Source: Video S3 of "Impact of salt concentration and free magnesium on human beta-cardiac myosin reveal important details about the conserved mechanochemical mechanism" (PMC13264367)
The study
The authors compare wild-type (WT) human beta-cardiac myosin subfragment 1 (S1) with a dilated cardiomyopathy mutant, E525K, in purified-protein assays of ATPase activity, actin binding and motility, while varying salt or free magnesium.

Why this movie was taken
It is an example from the in vitro motility assay at different magnesium concentrations, with ionic strength held constant using KCl. There are no cells. GFP-tagged S1 is fixed to a nitrocellulose-coated coverslip by anti-GFP antibody and is not visible; rabbit skeletal actin filaments labelled with Alexa Fluor 555-phalloidin appear white on black. The buffer contains 2 mM ATP, methylcellulose and an oxygen scavenger, at 25 °C. Single panel, labelled "WT 10mM Mg"; this is probably total MgCl2, matching the paper's 8.7 mM free Mg condition. Fluorescence microscope; printed clock 00:00 to 00:30, read as min:s, with about one distinct image per second. Scale bar 10 µm.

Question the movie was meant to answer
How do actin filaments behave on WT myosin at this magnesium concentration; do they move, and if so how fast and in what manner?

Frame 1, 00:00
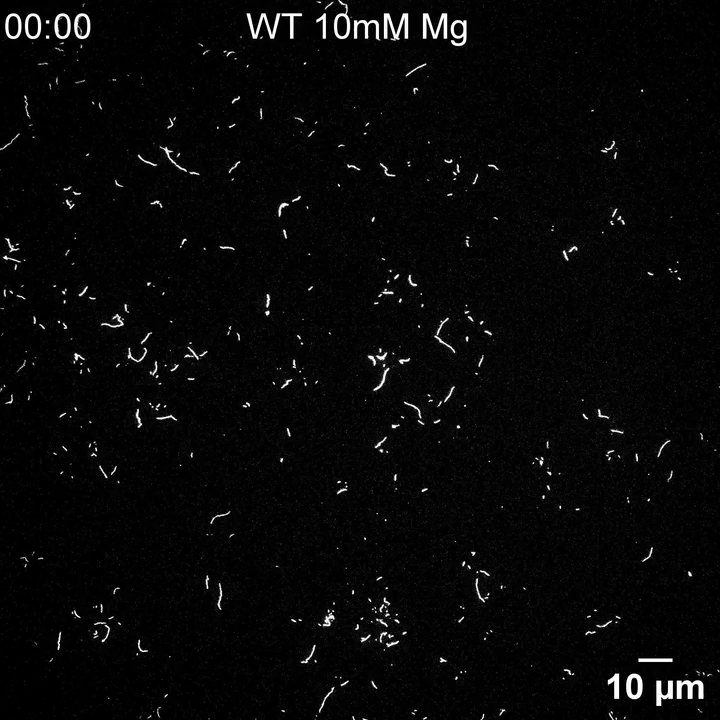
The actin filaments here are the only visible part of a two-protein motor system: a lawn of human beta-cardiac myosin heads (S1), tethered to the coverslip by antibody and unlabelled, would propel them using 2 mM ATP. Each head binds actin, releases phosphate around its power stroke, then releases ADP; ATP binding then detaches it. Because many heads share a filament, sliding speed usually depends on how quickly strongly bound heads let go. In other myosin studies, free magnesium slows ADP release, prolonging attachment, so this high-magnesium condition tests whether wild-type heads still move actin and whether they do so slowly. Constant ionic strength helps separate magnesium's effect from that of salt.

At clock zero, the filaments lie in focus along the surface, probably held there by myosin heads with help from methylcellulose, which limits diffusion away. They range from near-pointlike fragments to filaments of about 10 µm or more, and several are curved or sharply bent. Short pieces often cluster together, perhaps because longer filaments have been severed by opposing motor forces, although shearing during preparation or clumped landing could explain this too. Bending would fit motors pulling or pinning a flexible filament, but one frame cannot distinguish active sliding from stationary binding.

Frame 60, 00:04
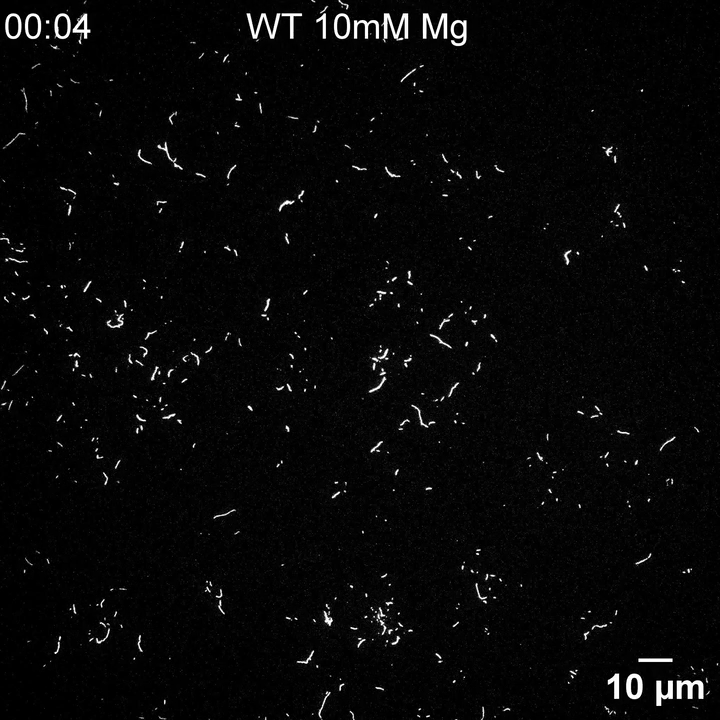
Wild-type myosin is sliding actin even in this high-magnesium buffer. Nearly every well-isolated filament advances along its own length, each in its own direction, which argues against stage drift or flow. They typically shift about 1.6 µm in 4 s, or 0.4 µm/s. That requires heads to keep cycling through binding, power stroke and ATP-driven detachment, but this movie alone cannot show whether magnesium has slowed them.

The motors are probably also tearing filaments apart. A long curved filament at the upper left parts near its middle, a sharply bent one right of centre separates at its corner, and a U-shaped one becomes three pieces, with gaps appearing within the first couple of seconds. The pieces of the U still slide in the same head-to-tail order, as parts of one polar filament should. By contrast, the segment lying just beyond the long curved filament slides the opposite way, so it is probably a separate filament of opposite polarity. Probably some heads hold a stretch of actin while others push the rest, so strain builds and snaps it, as reported for skeletal myosin fragments in this type of assay (PMC7948409); slower ADP release could increase that drag. Inactive heads acting as anchors or light damage could contribute. These breaks strengthen the earlier idea that the clustered fragments arose by severing.

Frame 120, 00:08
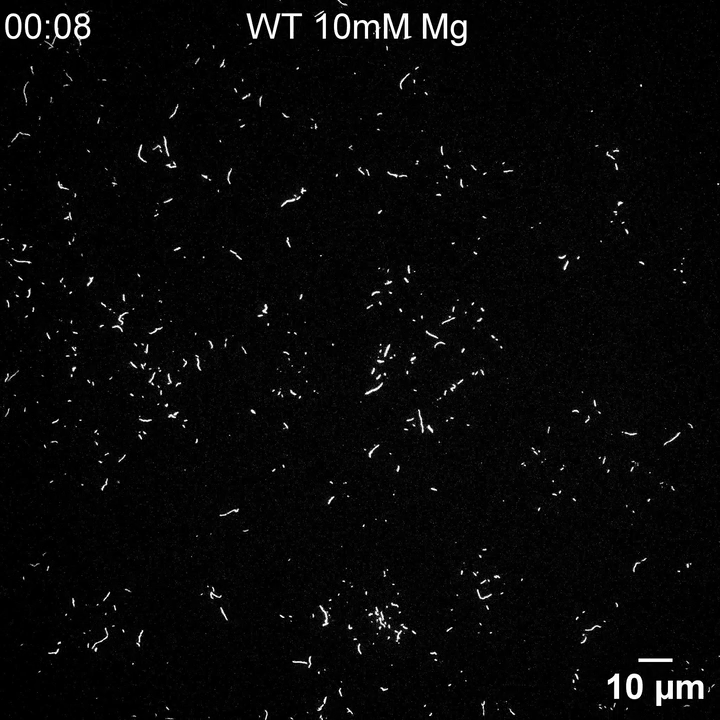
Beta-cardiac heads keep propelling actin, and the unevenness of their pull is now clearer. Well-isolated filaments typically advance 1.5 to 2.1 µm along their own axes in 4 s, about 0.4 to 0.5 µm/s, with a few near 0.2 or above 0.6. The apparent gain on the last interval is not a real speed-up, because the images are unevenly spaced. The slower filaments probably meet more long-bound or damaged heads that resist the active ones.

Severing also continues. A long straight filament right of the centre kinks near its middle within a second and parts there; its front piece slides on while the tip of the rear piece turns aside, so the two diverge. A bent one below it loses its leading tip, which crumples, and an isolated hooked one sheds a short piece near its bend, where curvature strain adds to motor tension. Elsewhere a short filament crumples into a compact hook, as expected if its front is pinned while heads behind keep pushing. Two fragments travelling in line close their gap, so the trailing one moved faster; contact need not mean rejoining. Motility persists, but increasingly on shorter pieces.

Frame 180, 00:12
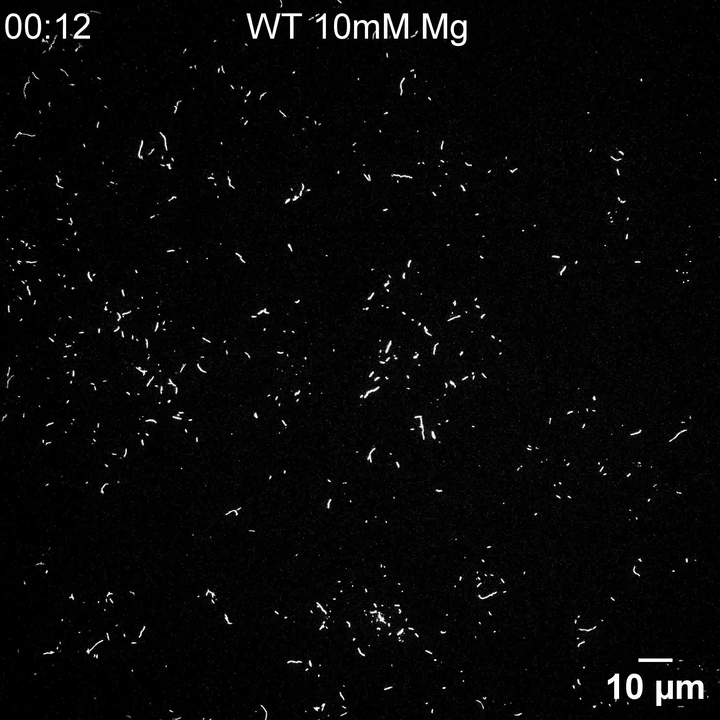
The wild-type heads keep cycling at much the same pace, with no sign of a stall. Well-isolated filaments typically slide about 1.3 to 1.8 µm along their own axes in 4 s, roughly 0.3 to 0.5 µm/s, and only a few percent stay put. The pair of longer ones near the upper left advance about 1.4 to 1.9 µm, so length does not hold them back.

Resistance still shows locally, and it appears to be reversible in places. A tightly folded filament left of centre opens into a more extended shape over about 2 s, as expected if a holding head let go and its neighbours pulled out the slack. Elsewhere the strain ends in breakage: a thick, nearly continuous filament or small bundle above it opens gaps and becomes separate pieces. Fragments from a tight group right of centre also spread apart in different directions, so severed pieces remain motor-driven. Slower ADP release could lengthen the holding phase, but without another magnesium level that remains a guess.

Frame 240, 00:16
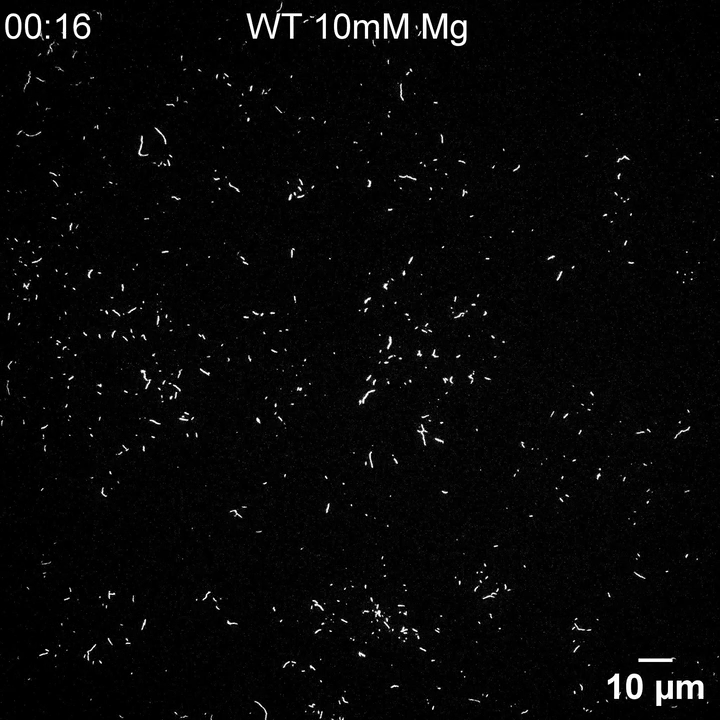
Wild-type heads keep driving actin at an unchanged pace, while the load they place on individual filaments is steadily shortening the population. Well-isolated pieces typically slide about 1.3 to 1.9 µm in 4 s, roughly 0.3 to 0.5 µm/s. Since the start, filaments longer than 5 µm have fallen from about 39 to 17 while the number of separate pieces has risen by more than a quarter and the total visible length has barely changed. That is the signature of severing, not of actin being lost from the surface. The long upper-left pair still cover about 2 µm or more.

Severing is quick once a filament gives way. The filament left of centre that had just unfolded becomes a row of short pieces within about 2 s, so releasing its slack did not save it, and an arched one right of centre breaks up. Not every corner is a bend under strain: below the centre, a short filament sliding past the rear end of a longer one briefly makes a hook with it, then the two move apart, each on its own path. A C-shaped filament at the lower right straightens as it moves, probably following its leading end along a new path. The fragments still move, so breakage has not cost them their grip on cycling motors.

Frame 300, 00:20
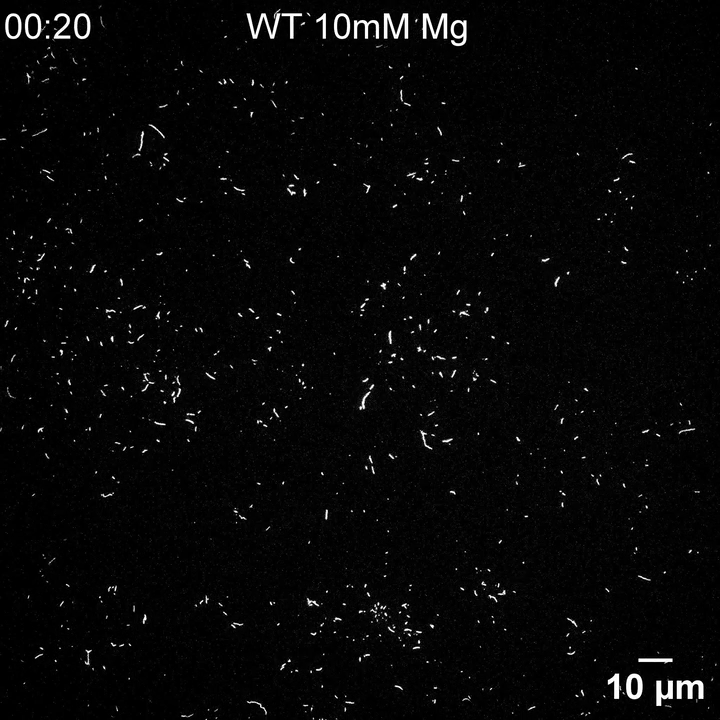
Wild-type heads are still cycling without a stall: isolated filaments typically slide about 1.5 to 2.1 µm along their own axes in 4 s, or roughly 0.4 to 0.5 µm/s. The pace shows no decline after 20 s, as might be expected if ATP were running out or heads were being progressively damaged.

Severing continues: a gently bent filament above the centre parts within about 2 s and its pieces separate, and the irregular filament left of centre becomes several fragments by the end. In the dense group near the bottom, a compact clump loosens into scattered short pieces, so its fragments are probably being carried apart by motors according to each one's polarity.

Steering also shows. A short filament above the centre curls into a C as it advances, probably because heads bend its leading tip or briefly hold it. The thick filament or bundle near the centre instead straightens while sliding lengthwise about 1.5 µm, close to the pace of the thin ones, and stays intact; several filaments side by side would resist breaking better.

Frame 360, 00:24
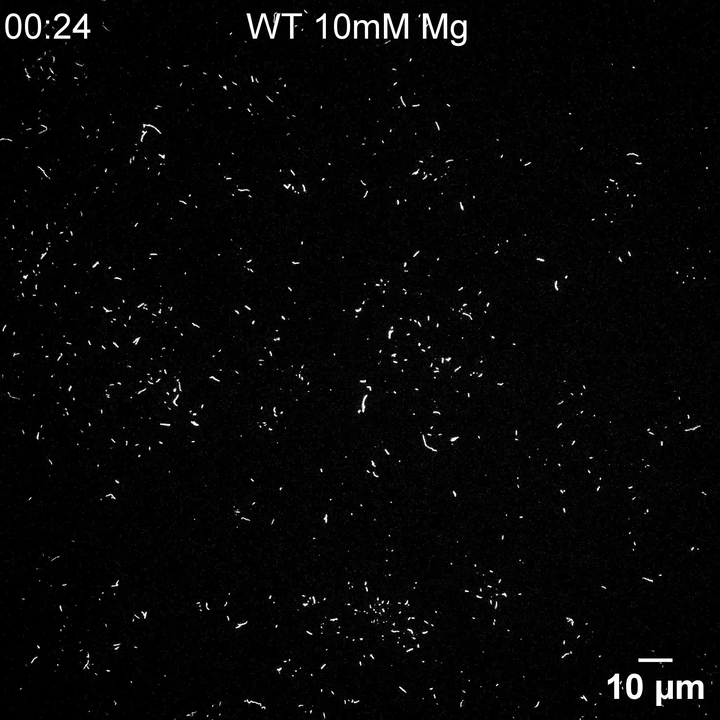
Wild-type heads keep cycling steadily: well-isolated filaments typically slide about 1.3 to 1.8 µm along their axes in 4 s, still roughly 0.4 µm/s.

The clearest sign of independent pulling is a compact actin clump just above the centre, which opens over about 2 to 3 s into a ring of short pieces spreading outward. Flow would carry them together, so the heads are probably driving each piece according to its own polarity. The clump may be a severed, crumpled filament, or several filaments that landed together.

Bending remains reversible: a short C-shaped filament nearby straightens as it advances, and a V-shaped one opens, as expected if a holding head lets go. Other filaments break, including the curved one at the lower edge, which kinks and becomes segmented. The long upper-left pair converge, but touching ends do not show rejoining.

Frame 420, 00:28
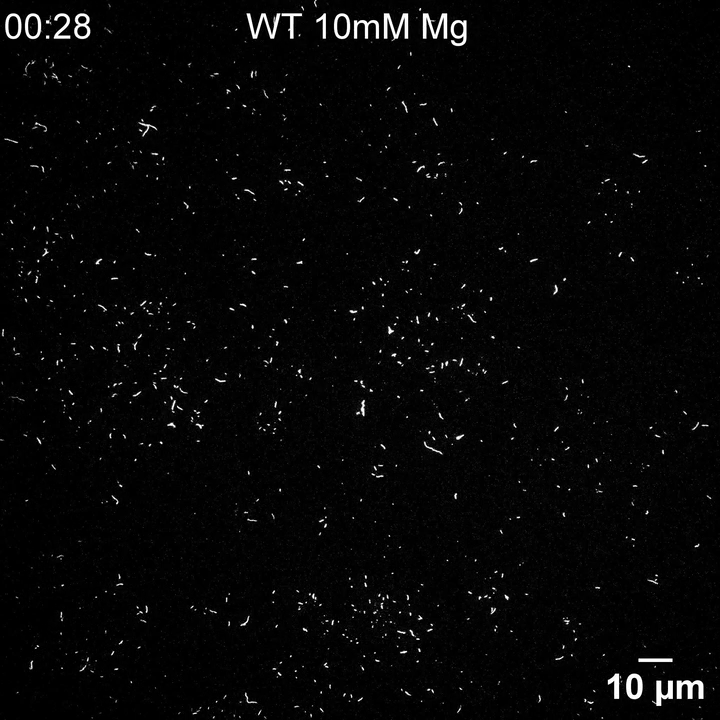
The wild-type heads are still cycling at an unchanged pace: well-isolated filaments typically slide about 1.3 to 1.8 µm in 4 s, again near 0.4 µm/s. In this high-magnesium buffer they therefore sustain motility for almost 30 s, while breakage leaves them moving ever shorter actin; only a handful of filaments longer than 5 µm remain.

The L-shaped filament below the centre shows coordinated pulling. Its trailing arm shortens as the rest advances, so the filament follows its leading end around the bend without breaking. Where pulling is uneven, a thick filament just above the centre crumples into a compact body, and a bright one left of centre splits into separate pieces. A nearby fragment group widens into a ring.

The thick filament near the centre shortens because its rear keeps advancing, about 1.6 µm, while its front gains only a few tenths of a micrometre; a side piece stands apart at its lower end. Its front is probably held by resisting heads. The shortening would fit filaments of a bundle being driven past one another, but a single filament compressed behind a held front would shorten too. The long upper-left pair now overlap in a branched shape, so their earlier contact gives no evidence of end-to-end rejoining.

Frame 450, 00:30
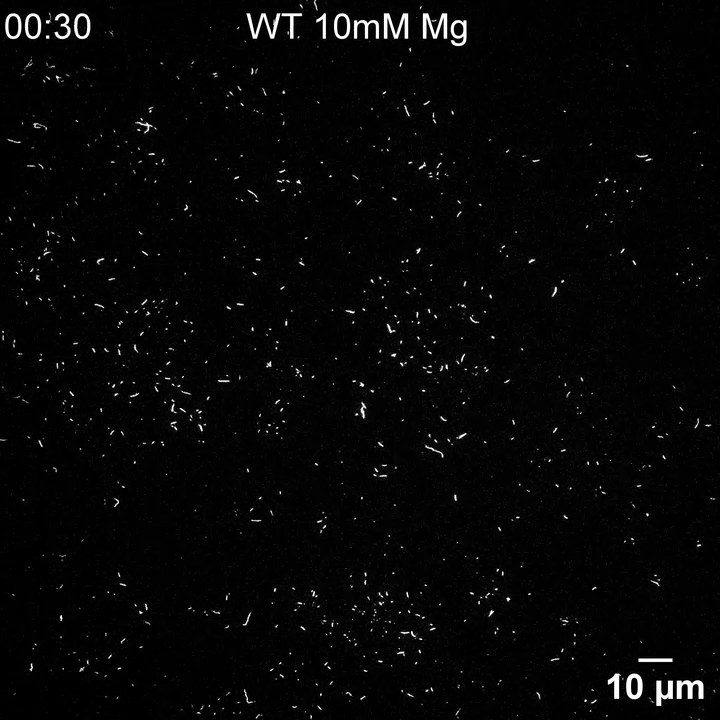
Wild-type heads are still cycling at the same pace as the recording ends: isolated filaments slide about 0.7 to 1 µm along their own axes in 2 s, again roughly 0.35 to 0.5 µm/s.

The thick filament just above the centre, which had crumpled into a compact body, reopens into an elongated, bent shape within about 2 s. Crumpling is therefore not always a step toward breakage; probably a holding head detached and its neighbours pulled out the slack. A compact bright filament right of centre likewise extends. The L-shaped one continues past its corner with less trailing arm, while the thick filament or bundle near the centre becomes kinked and more branched, as expected if its filaments are pulled separately or if it buckles behind its held front.

Over 30 s, this high-magnesium buffer supports continuous but uneven sliding, with frequent bending and severing. Slower ADP release may contribute to the drag, but the movie cannot show this without another magnesium level.

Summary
Surface-tethered wild-type cardiac myosin heads bind actin, stroke, release ADP and detach when ATP binds; many unsynchronised heads together slide each filament. At 00:00 the actin includes filaments of about 10 µm or more, alongside many short pieces. By 00:04 filaments are advancing along their own axes in different directions, which argues for motor-driven sliding over flow. Well-isolated filaments average about 0.4 µm/s, mostly 0.3 to 0.5, with no stall or decline through 00:30, and only a few percent stay put. Small rises between intervals reflect uneven image spacing.

The pulling is uneven. Filaments kink, curl or crumple, as expected if some heads hold while others push. Some recover, such as the crumpled thick filament that reopened by 00:30; another unfolded by 00:12 but was in pieces by 00:14. Breakage starts in the first seconds. Filaments longer than 5 µm fall from about 39 to 7, and the number of pieces rises by roughly 40%, while total visible length falls much less, so most of the change is severing and not loss of actin. The fragments keep moving and spread from their groups.

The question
Yes, actin moves on wild-type myosin at this magnesium concentration. It slides continuously but unevenly, at about 0.4 µm/s by the printed clock, with frequent bending and severing. Movement and its manner are clear from 00:00 to 00:04 and in every later interval; the loss of long filaments shows best between 00:00, 00:16 and 00:30.

This movie alone cannot say whether magnesium slows the motor, but the companion wild-type movie at 1 mM magnesium can help. There, filaments slide at about 3 µm/s on the same kind of clock, roughly seven times faster. That is strong slowing at high magnesium and fits longer attachment through slower ADP release, although the cause is not seen. Each condition is a single example. Absolute speeds depend on the clock: the same laboratory lists about 1.6 µm/s for wild-type S1 in an earlier assay (PMC9691020), so the ratio is safer than either value.

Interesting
1. Speed hardly depends on filament length: pieces near 1 µm and filaments above 4 µm both move at about 0.4 µm/s. Even short pieces may engage enough heads for detachment to limit speed. I am confident in the trend, less in the cause. Repeating it at several S1 densities would test it.

2. Severing is frequent and often occurs at bends. Skeletal myosin fragments also sever actin in this type of assay, through forces that shear and buckle it (PMC7948409). Long filaments also disappear in the 1 mM movie, so high magnesium is not required. Because actin there slides about seven times farther, breakage per distance may be greater at high magnesium, but starting lengths differ. Inactive heads or light damage could add to it. Matched starting lengths, lower light, and an illuminated control with filaments held but not sliding would separate these causes.

3. The E525K mutant at 10 mM magnesium slides actin at about 1 µm/s in its companion movie, roughly twice the wild-type speed here, yet it is also several times slower than in its own 1 mM movie. The mutant may therefore keep the magnesium sensitivity but release actin sooner. I am moderately confident of the difference, from one movie each, and unsure of the cause. ADP-release rates at both magnesium levels would test it.

